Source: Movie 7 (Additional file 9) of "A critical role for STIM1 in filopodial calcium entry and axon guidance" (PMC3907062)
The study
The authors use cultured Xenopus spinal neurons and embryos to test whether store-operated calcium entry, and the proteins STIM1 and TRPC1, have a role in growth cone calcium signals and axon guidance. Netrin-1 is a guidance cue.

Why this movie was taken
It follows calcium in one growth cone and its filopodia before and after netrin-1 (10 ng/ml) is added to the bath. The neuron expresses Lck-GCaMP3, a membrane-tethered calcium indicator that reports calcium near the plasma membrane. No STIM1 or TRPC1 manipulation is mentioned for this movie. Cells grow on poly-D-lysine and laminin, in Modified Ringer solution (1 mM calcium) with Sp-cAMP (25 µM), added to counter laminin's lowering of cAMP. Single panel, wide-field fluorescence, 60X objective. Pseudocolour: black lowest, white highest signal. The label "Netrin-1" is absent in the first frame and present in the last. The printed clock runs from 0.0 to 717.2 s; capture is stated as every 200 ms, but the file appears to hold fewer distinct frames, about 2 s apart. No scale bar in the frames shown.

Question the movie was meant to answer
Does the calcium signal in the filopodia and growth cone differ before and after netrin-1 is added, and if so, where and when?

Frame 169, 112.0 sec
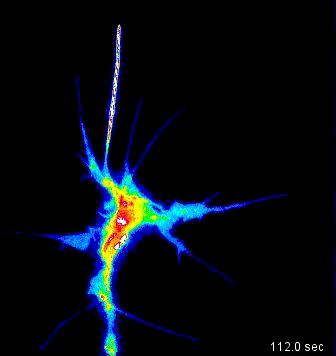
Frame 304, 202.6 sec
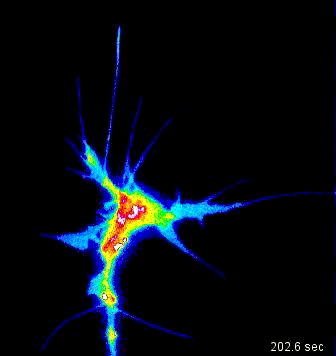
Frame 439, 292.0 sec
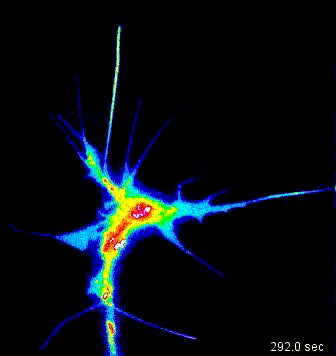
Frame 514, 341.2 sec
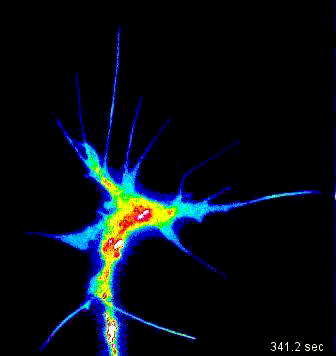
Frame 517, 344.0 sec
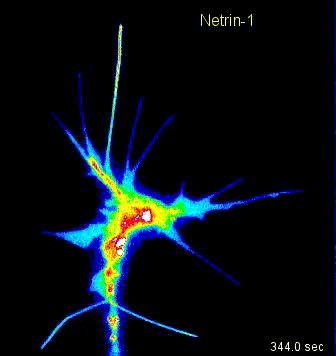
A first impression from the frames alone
The strongest filopodial calcium event precedes netrin-1; later activity is weaker but much longer. Seen: the transient from 74.6 to about 136 s reaches the top of the display scale along most of the shaft (101.2 to 122.6 s). From 254 to 298 s, and for about 270 s after the label, the same filopodium mostly stays at mid-scale. Activity therefore changes from one intense pulse to a lower plateau. Inference: if netrin-1 acts here, it may prolong low-rate entry or slow removal rather than make events larger. Channel inactivation or indicator loss could also lower the peaks. Scoring by amplitude and by duration would give opposite answers about netrin-1.

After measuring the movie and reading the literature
Filopodium's strongest calcium pulse came before netrin-1
In one nerve growth cone, the longest filopodium gave its brightest calcium signal (about one minute) well before netrin-1 was added; its later activity was several times weaker but longer, most of the other filopodia did the opposite and peaked after netrin-1, and the weaker mode had already begun before the addition.

The tests that would decide cause (vehicle control, more netrin-1 cells, raw data with a membrane marker) cannot be run on these files. What follows is one pulse in one filopodium.

Filopodia fire local calcium entries, and the paper scores how many fire and how often. The first reader noticed that the longest filopodium has its strongest event well before netrin-1 and weaker, longer activity later.

That is seen. The shaft is quiet until 73 s, lights at the tip within one sample, fills towards the base, and goes dark within a few seconds after 131 s. Because the display clips, I measured the faint glow beside the shaft: 12-14 units in the pulse, 2.7 at 258-294 s, 2.9-3.1 after the label, 0.4 at rest. Later activity is therefore about 4-5 times weaker by this measure, though widening may add to the pulse. It is a series of bouts, the longest 446-573 s, rather than a plateau.

Several results limit the finding. Only 3 of 10 filopodia peak before the label and 7 peak after it. Time active is longer after the label at low and middle thresholds (191 against 88 s) but not at the highest (0 against 27 s). Total unclipped glow is slightly larger before than after (863 against 698), although the clipped colour scale says the reverse. So amplitude and duration differ, but total signal does not clearly favour either period.

Cause cannot be told. The weak mode was running for about three minutes before the label, so netrin-1 did not cause the drop in strength. Bleaching is unlikely, because body and other filopodia brighten. A knot travels down the shaft, so some of the pulse may be swelling, but the fast collapse and the tip glow argue that most is calcium. Medians rise in all 10 filopodia after the label, and the paper reports a slow growth-cone rise after netrin-1 (Figure 2E), so a netrin-1 share in the longer activity is plausible. Yet this body was already rising, one filopodium rose just before the label, and the recording is cut there with a shift in image and shape. Late dimming coincides with the tip bead separating.

Figure 4D shows this growth cone but crops the long filopodium and plots three others. Spontaneous tip-started events are already reported. New is only this unplotted trace, as a caution that counts ignore size and duration; the earlier fluo-4 papers were not read. The sole untreated movie shows brief events only.

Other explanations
- NETRIN-1 PROLONGS LOW-RATE ENTRY (first reader), about 0.2. For: longest bout (446-573 s) is after the label; 10 of 10 medians rise; Figure 2E. Against: low mode precedes the label; in 7 of 10 filopodia peaks also get larger after it, so 'longer but not larger' is not the general response of this cell; glow integral is not larger; no control.
- SWELLING, MOVING BLEB OR DEFOCUS as major part of the first pulse, about 0.15. For: a faint thickening moves baseward from about 50 s and becomes a bright knot; apparent width 2.5 to 9 px; glow/core ratio rises. Against: collapse in one or two samples; the tip, away from the knot, still has about 3 times its later glow.
- BLEACHING OR GENERAL INDICATOR LOSS, <0.05. Against: body and other filopodia brighten. Local thinning of this shaft after about 540 s remains possible.
- DISPLAY OR COMPRESSION ARTEFACT, <0.05 for the existence of the pulse. It does affect size and integral. Decoded Movie 1 traces resemble Figure 3B.
- FOCUS SHIFT AT THE SPLICE: can alter post-label levels and medians; cannot explain the weak 257-297 s bout before it.

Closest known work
Nearest opened: PMC3907062, the source. Same: spontaneous tip-started filopodial entries before netrin-1, more after it, slow growth-cone rise, same cell in Figure 4D. Left as new: only the description of one unplotted filopodium whose strongest pulse precedes netrin-1 while later activity is weaker and longer, and the caution that event counts ignore this.
- PMC9414478 (opened at passages): store-operated entry, TRP channels and filopodia number; no netrin-1 or pulse shapes.
- PMC4061854 (abstract only): long spontaneous whole-growth-cone calcium waves in rat neurons; no filopodia.
- PMC5214882 (abstract only): netrin-1 and calcium in cortical axons; no filopodial events.
The fluo-4 filopodia papers cited by the source (refs 14, 15, 26) did not come up in my searches and were not read; they may already report amplitude or duration.

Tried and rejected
- Nearest-colour peak as size measure: rejected, pulse clips and thin-line colour is degraded; unclipped glow used.
- 'Duration gives the opposite answer': only partly kept. True for low and middle thresholds; false for high thresholds and for the unclipped integral.
- Generalising to the cell: rejected, 7 of 10 filopodia peak after the label.
- Fixed shaft centre across the splice: rejected, recentred before and after (mean shift 1.5 px).
- Ratio to baseline: not claimed, display floor hides true baseline.
- Movies 5 and 6 traces: mostly filopodia moving through fixed lines, not counted as events. Movie 2 not traced.
- Figure 4D not digitised.

